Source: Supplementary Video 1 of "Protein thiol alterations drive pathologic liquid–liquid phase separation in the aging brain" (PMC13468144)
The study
The authors examine chemical modifications of protein cysteines in the ageing mouse brain, and how these and hydrogen sulfide (H2S) relate to protein condensates, including those of the synaptic protein synapsin 1.

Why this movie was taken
To follow synapsin 1 and synaptic vesicle release in live primary hippocampal neurons from newborn mice. Left column: mScarlet-synapsin 1. Right column: synaptophysin-pHluorin, a pH-sensitive vesicle reporter that is dim in acidic vesicles and brighter at neutral pH, as after fusion. Colour shows intensity (dark blue/purple low, yellow/white high). Rows: Control (no pretreatment); GYY (GYY4137, slow H2S donor, 100 µM); PG+AOAA (propargylglycine plus aminooxyacetic acid, inhibitors of H2S production, 1 mM); pretreatment 1 h. The corner dot gives the phase: blue, rest (2.5 mM KCl); green, activation (92.5 mM KCl); red, 50 mM NH4Cl, which alkalizes the sample to show total pHluorin. Printed clock 0 to 249 s; scale bars 10 µm.

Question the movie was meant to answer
How do the synapsin 1 and pHluorin signals behave across the three phases, and does this differ between the pretreatments?

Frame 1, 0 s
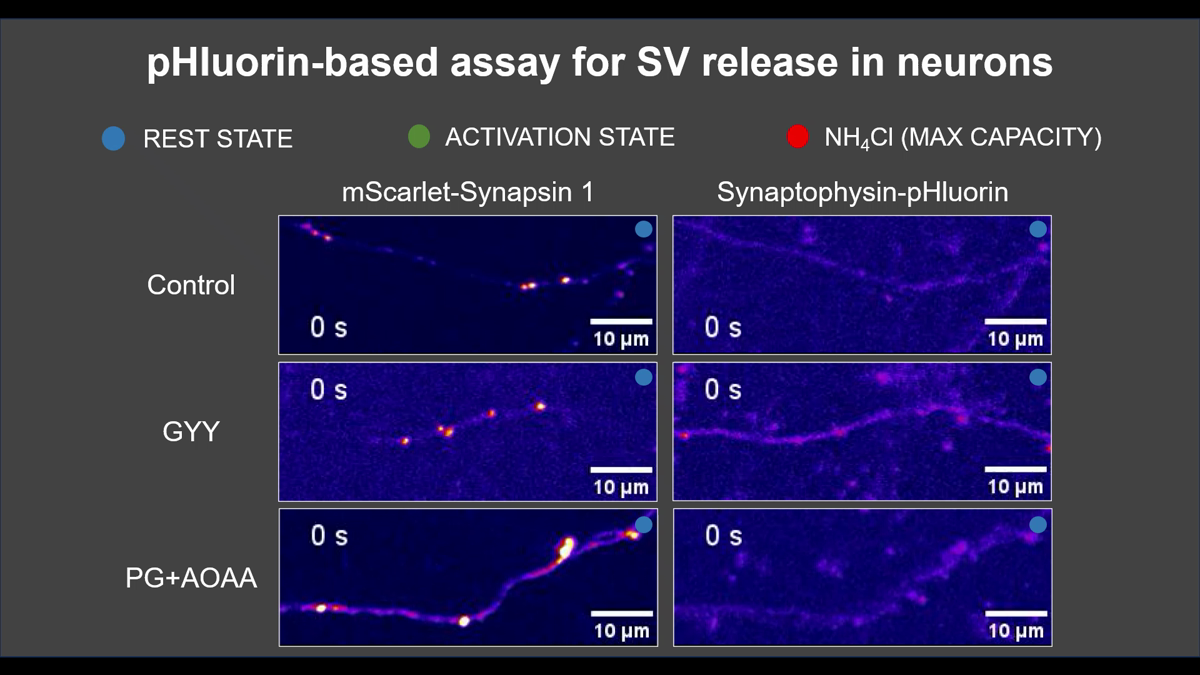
These are axons of hippocampal neurons at rest, studded with presynaptic boutons where synaptic vesicles are stored. Synapsin 1 coats vesicles and helps hold them together in a reserve cluster, and in other work it forms liquid-like condensates with them. Depolarization opens calcium channels; calcium triggers fusion, and kinases phosphorylate synapsin, which then typically disperses along the axon. High KCl will impose that depolarization here, and NH4Cl will later unmask the pHluorin still hidden in acidic vesicles, giving the total against which release can be judged. The pretreatments ask whether H2S supply, possibly through cysteine modification, tunes clustering or release.

At 0 s, synapsin is gathered in discrete, roughly micrometre-sized puncta in all three axons, as expected of resting vesicle clusters. Synaptophysin-pHluorin is only faint along the same paths, without strong puncta at most synapsin sites, so most of the reporter is probably quenched inside acidic vesicles; the weak axonal outline probably reflects a surface fraction. The PG+AOAA axon also carries synapsin along its shaft and in larger accumulations, whereas the GYY axon has small puncta over a weak shaft signal. With one field per condition, expression level or display scaling could explain these differences, so they cannot yet be credited to H2S.

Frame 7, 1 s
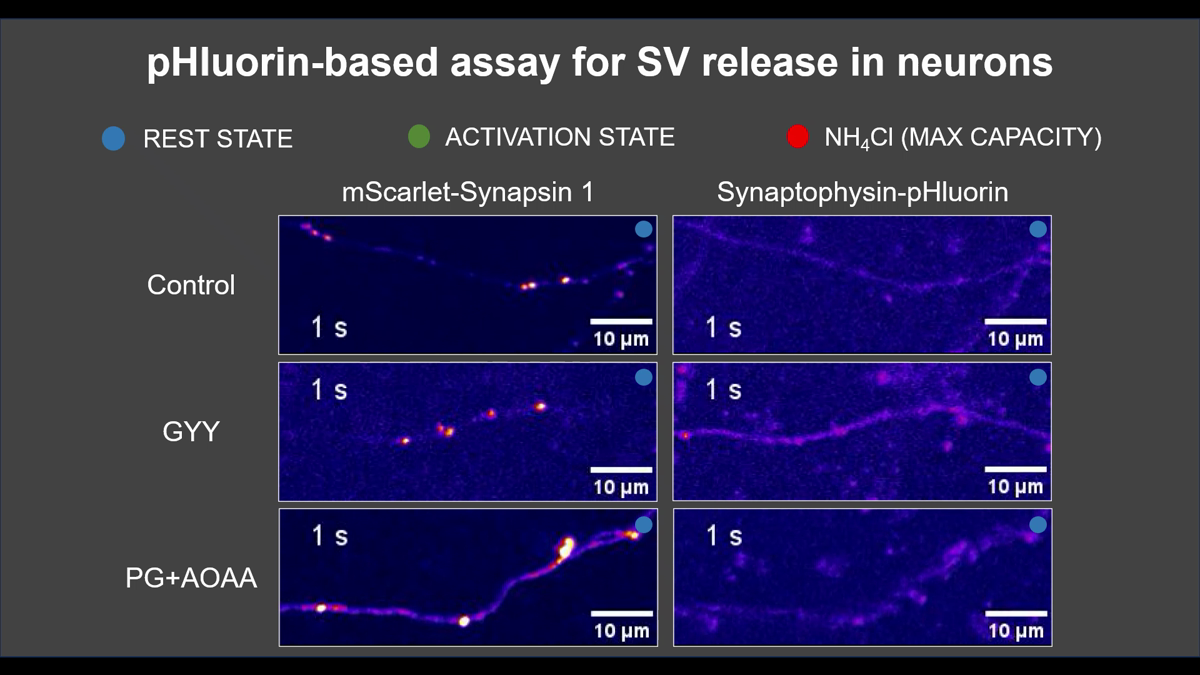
The boutons stay at rest, and neither vesicle clustering nor release changes visibly over this second. In all three axons the synapsin 1 puncta keep their positions and approximate brightness, including the large accumulations and shaft signal in the PG+AOAA axon, and synaptophysin-pHluorin remains a faint outline with no new bright sites. The slight dimming around the GYY puncta and in its pHluorin trace is no larger than frame-to-frame noise in a weak signal.

This steadiness says that any spontaneous fusion is too sparse, or too quickly offset by endocytosis and reacidification, to show at this scale. It does not mean the clusters are static inside: in other work synapsin molecules exchange in and out of a cluster within seconds to minutes while its outline holds, and a puncta image cannot reveal that turnover. One second is also a very short baseline, so differences in resting stability between pretreatments remain untested.

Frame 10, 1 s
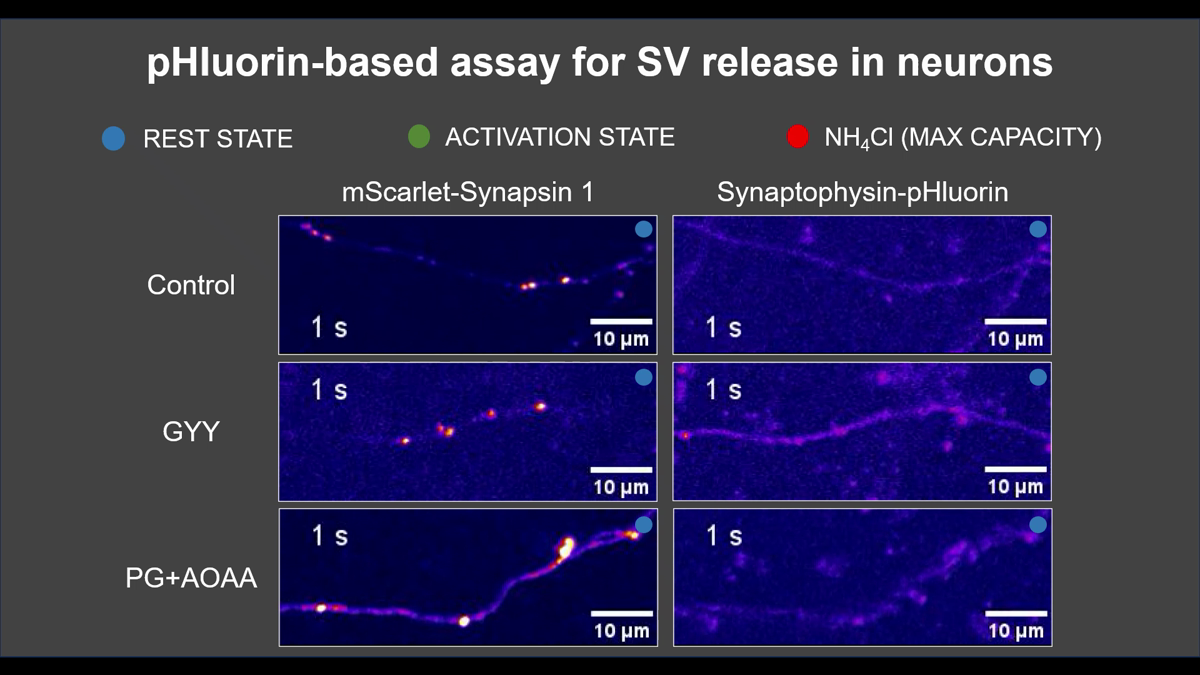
The boutons have not visibly changed: the clock still reads 1 s, so this is effectively the same resting moment, and neither synapsin 1 clustering nor synaptophysin-pHluorin signal shifts beyond noise in any of the three axons. It adds no new information about resting stability or about the pretreatments.

The resting pHluorin pattern does bear on how release should be judged later. The GYY axon carries a more continuous pHluorin outline than the control, with one brighter spot at the edge of the field where no matching synapsin punctum is seen. That signal is reporter already at near-neutral pH, probably stranded on the axonal surface or in a non-acidic organelle, and its steadiness argues against ongoing release there. Because such a standing pool differs between axons, exocytosis will have to be read as each bouton's rise above its own baseline, scaled to its NH4Cl maximum, rather than as absolute brightness.

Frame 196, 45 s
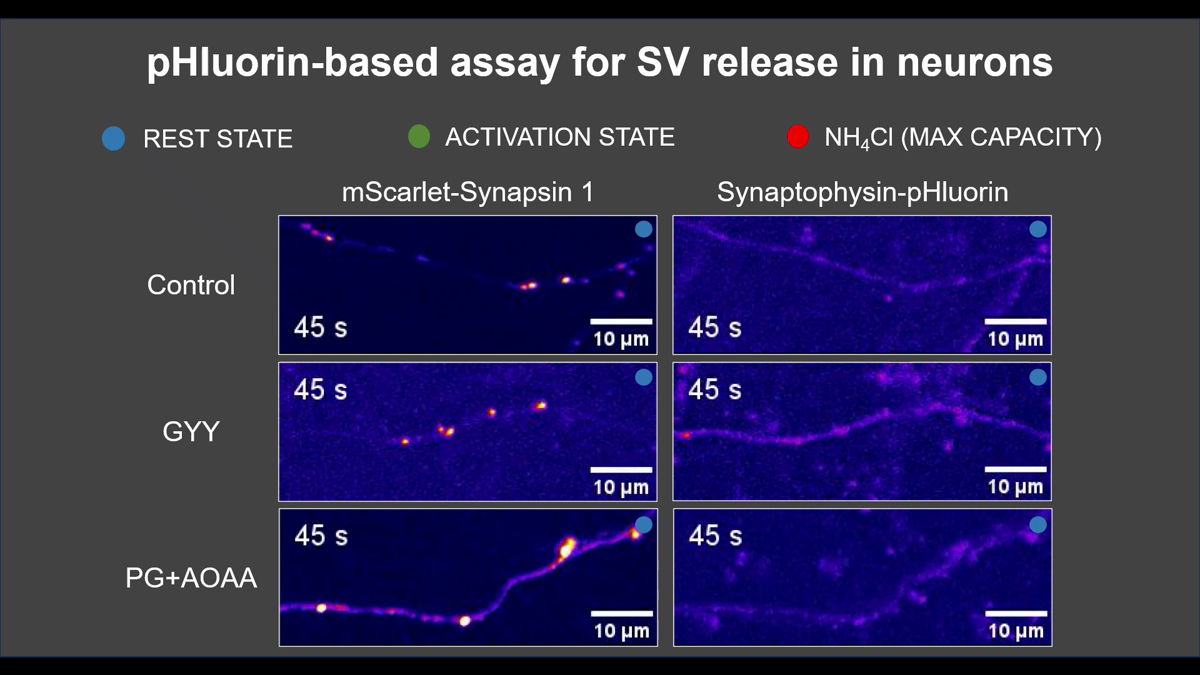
The boutons keep their vesicle clusters through about 45 s of rest, giving the longer baseline that was missing. Synapsin 1 puncta persist at the same sites in all three axons, including closely spaced neighbours that neither merge nor vanish, although single control puncta drift up or down in brightness. Probably synapsin binding to vesicles and to itself holds each cluster in place while individual molecules exchange unseen.

Not all synapsin is parked. In the PG+AOAA axon a faint packet travels about 9 µm along the shaft between two boutons from about 10 to 21 s, at roughly 0.8 µm/s, then stops and stays as a small spot. This is probably a group of vesicles in axonal transport; in other hippocampal axons vesicle packets are exchanged between boutons [PMC2908741].

Synaptophysin-pHluorin stays a faint outline with no new bright boutons, so resting fusion still does not outpace retrieval and reacidification enough to show. The bright spot at the edge of the GYY axon also persists, as expected of a stable neutral-pH pool. Near the large PG+AOAA accumulation the fainter of two parallel strands is harder to resolve, probably a small neurite or focus shift, and not evidence of release or of a drug effect.

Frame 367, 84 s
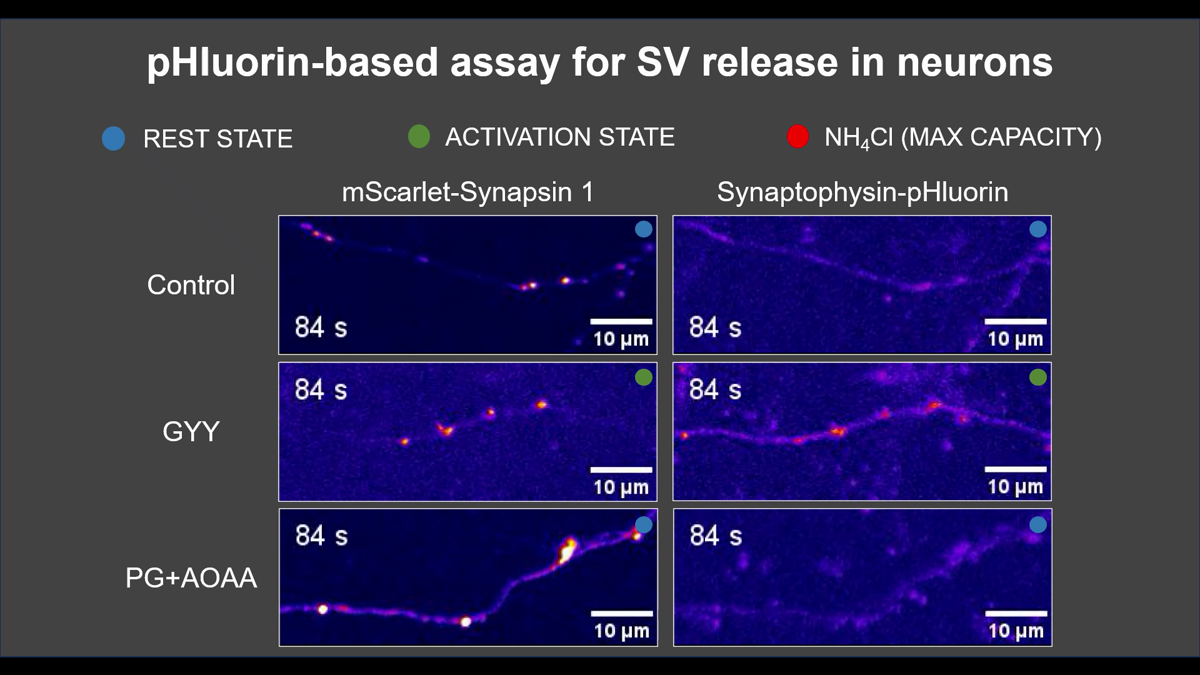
The boutons of the GYY axon have begun to release vesicles: at the switch to high KCl, about 82 s, synaptophysin-pHluorin starts to climb, and by 84 s it is clearly brighter at four sites matching the synapsin 1 puncta along this axon. Depolarization probably opens calcium channels, and fusion exposes the quenched reporter to neutral medium faster than retrieval and reacidification can hide it. Confinement to boutons argues against a general pH or focus artefact. Two of the boutons drift slightly brighter just before the switch, so the exact onset is uncertain. A spot without an obvious synapsin punctum looks bright too, but it reached the same level several times at rest, so it is not evidence of release.

Synapsin 1 remains clustered at all four sites, with only small shape changes in the paired punctum. Release can therefore start before visible dispersal, probably from docked vesicles outside the reserve pool.

The control boutons are only just starting to brighten, although their phase dot still reads rest, so the dots mark the solution change only to within a second or more. The PG+AOAA axon shows no rise. GYY's lead reflects its earlier stimulation, not yet a drug effect.

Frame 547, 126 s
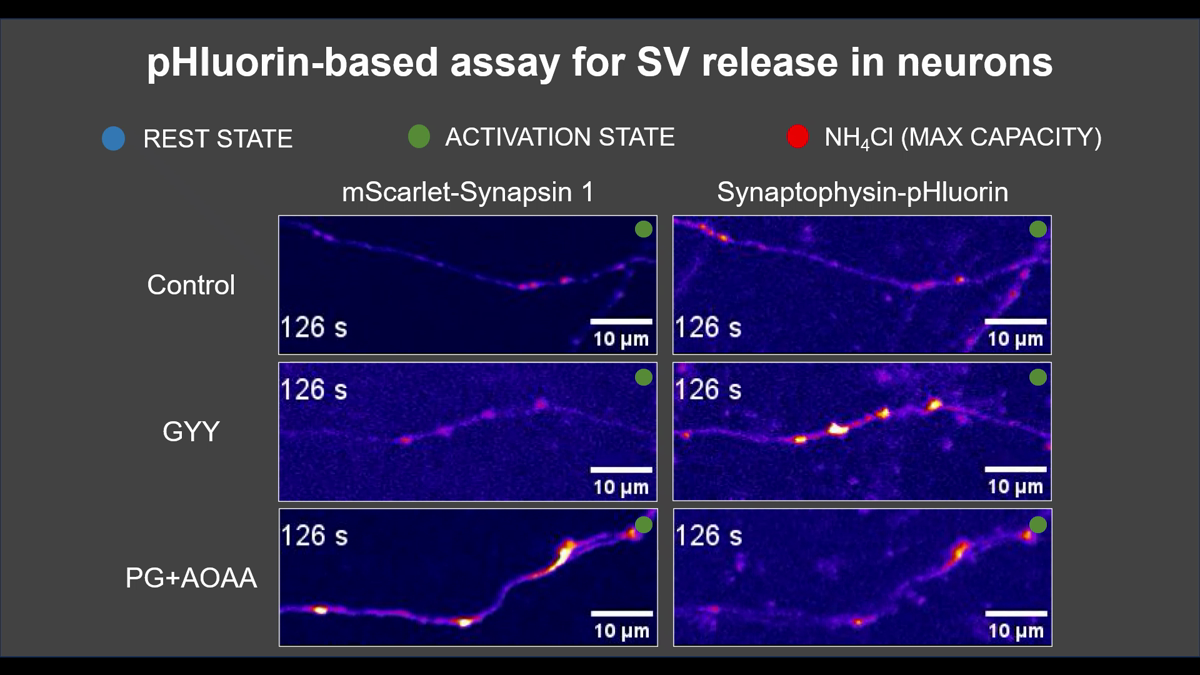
The boutons have all responded, but they are now at different ages of stimulation. Control synaptophysin-pHluorin rose about tenfold to a peak at 91 to 95 s and has since fallen by half or more at most boutons with KCl still present, so retrieval and reacidification already outpace fusion there. GYY climbed just as fast but holds its four boutons near that maximum, saturated at the second. Reporter also brightens between GYY boutons, probably by spreading along the membrane.

Synapsin 1 dispersed quickly in both axons: its puncta lost about half their brightness or more within roughly 10 s while the shafts beside them gained signal. That redistribution argues against bleaching; calcium-driven phosphorylation probably loosens synapsin from vesicles. In both, pHluorin rose first, consistent with docked vesicles fusing before the reserve is freed.

The PG+AOAA axon began releasing only at about 118 s, most strongly at its large accumulation, so this moment shows its first 8 s. Dispersal has started there too: the bouton beyond the accumulation has lost over a third of its synapsin, the shaft is brighter, and the saturated boutons are shrinking and elongating. Its remaining bright clusters are therefore not evidence of blocked dispersal, because saturation hides early loss and the other axons have had some 40 s.

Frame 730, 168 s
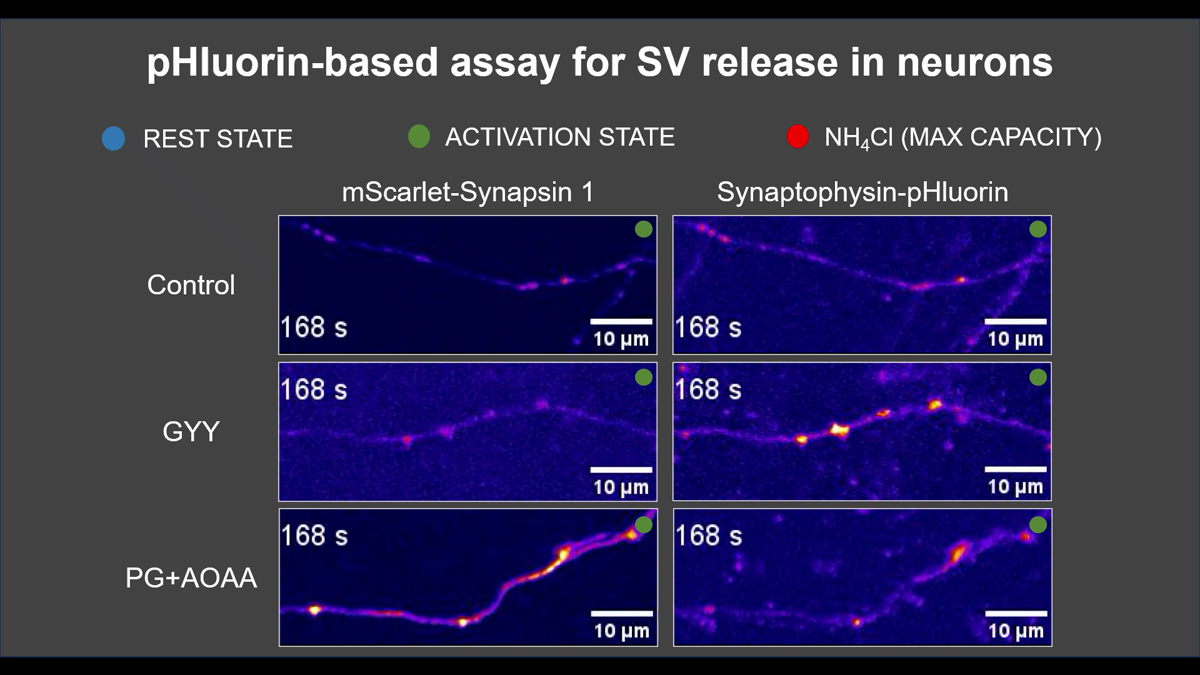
The boutons of the PG+AOAA axon reach their maximum and then start to slow, while the other two axons are already past theirs. In PG+AOAA, synaptophysin-pHluorin keeps rising at the large accumulation until about 145 s and then dips, and the far bouton and the one beyond the accumulation fade. In the control it declines unevenly, with some boutons flaring again near 142 s, and it falls along the side branch. In GYY one bouton has dropped by about 40% while the second stays near saturation. Fusion has probably slowed as calcium channels inactivate and ready vesicles run out, so retrieval and reacidification catch up; the bright sites could hold ongoing fusion or unretrieved reporter.

Synapsin 1 stays dispersed in GYY, with weak puncta over the shaft, and remains well below rest in the control, where one bouton and a small neighbouring site regain a little. PG+AOAA behaves differently. Its two isolated boutons smear along the shaft and dim, lowest at about 135 and 142 s, then regather into compact bright puncta by about 157 s although KCl continues. Their separate timing argues against a focus shift. The accumulation meanwhile thins and its neighbouring shaft brightens lastingly. Synapsin there can disperse, and two boutons recapture it, possibly because the calcium signal that keeps it phosphorylated has weakened.

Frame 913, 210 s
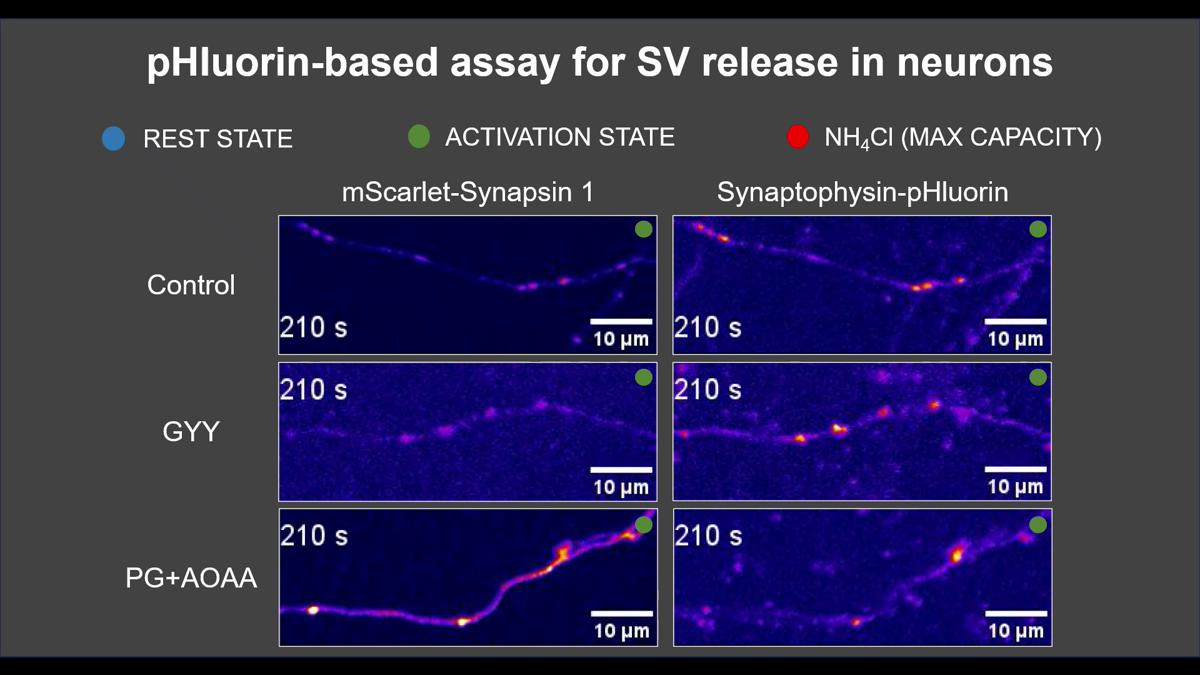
The boutons now diverge under continued high KCl: those in the GYY axon keep losing pHluorin signal, while those in the control flicker. All four GYY boutons have dimmed, the fourth by about half, and the membrane between them is back near its resting level. The stretch beyond the fourth bouton, which never responded, holds its signal, so bleaching is unlikely; retrieval and reacidification probably now exceed fusion.

In the control, pHluorin sank to its lowest at about 180 s and then rose again bouton by bouton: a small site first, one bouton peaking near 200 s, and the close pair and first boutons at 205 to 210 s. Because these flares come at different times without a matching change in synapsin 1 or in the shaft, a focus shift explains them poorly. Local bursts of fusion, or arrival of vesicles from the axon, are more likely. The large PG+AOAA accumulation also brightened again, into a compact core brightest between about 186 and 197 s, while its far bouton faded.

Synapsin 1 stays dispersed in GYY, with weak residual puncta and no clear reclustering. The PG+AOAA accumulation now loses much of its synapsin, leaving only a moderate swelling, while the two boutons that regathered it stay strongly clustered. Dispersal there differs between sites of one axon.

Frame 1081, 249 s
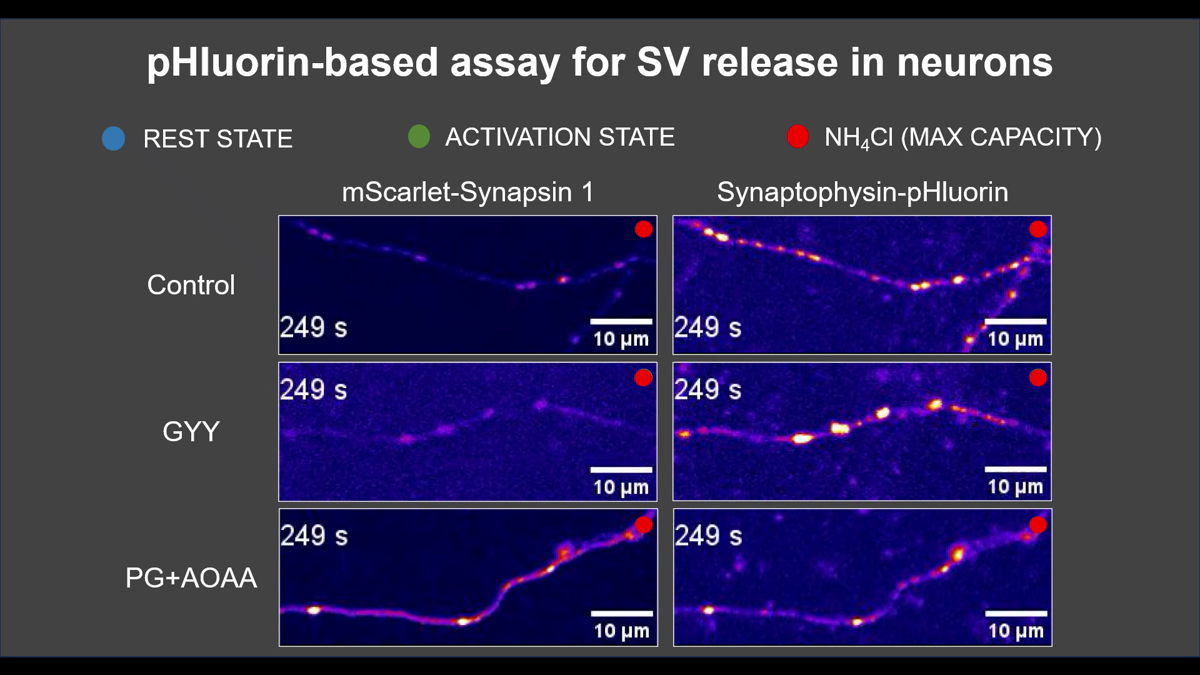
The boutons now reveal vesicles that were acidic at the end of high KCl: NH4Cl crosses membranes as ammonia and neutralizes vesicle interiors, unquenching stored reporter. Just before, synaptophysin-pHluorin had continued to fall. Three of four GYY boutons were close to rest by about 237 s, the control flares had died down, and the PG+AOAA accumulation had dimmed, so most exposed reporter had been retrieved and reacidified.

The unquenching is abrupt in GYY at 241 s, about 6 s before the phase dot changes, and comes in the control and PG+AOAA mainly between 245 and 248 s, so the solution reached the axons at different times. Synapsin 1 does not change at these steps. In PG+AOAA it brightens along the shaft at 237 to 240 s, probably a focus change, but that precedes the unquenching.

In the control many small sites appear along the axon and side branch, and the main boutons climb slightly above their earlier peak. The four GYY boutons saturate, showing that their dimming was not loss of reporter. In PG+AOAA the two synapsin-rich boutons more than double their stimulated maximum or nearly so, and small sites beside the accumulation light up, whereas the accumulation only regains its earlier maximum. Those two boutons thus released a smaller share, but boutons with dispersed synapsin also gain strongly after retrieval, so this gain alone does not show that synapsin held vesicles back.

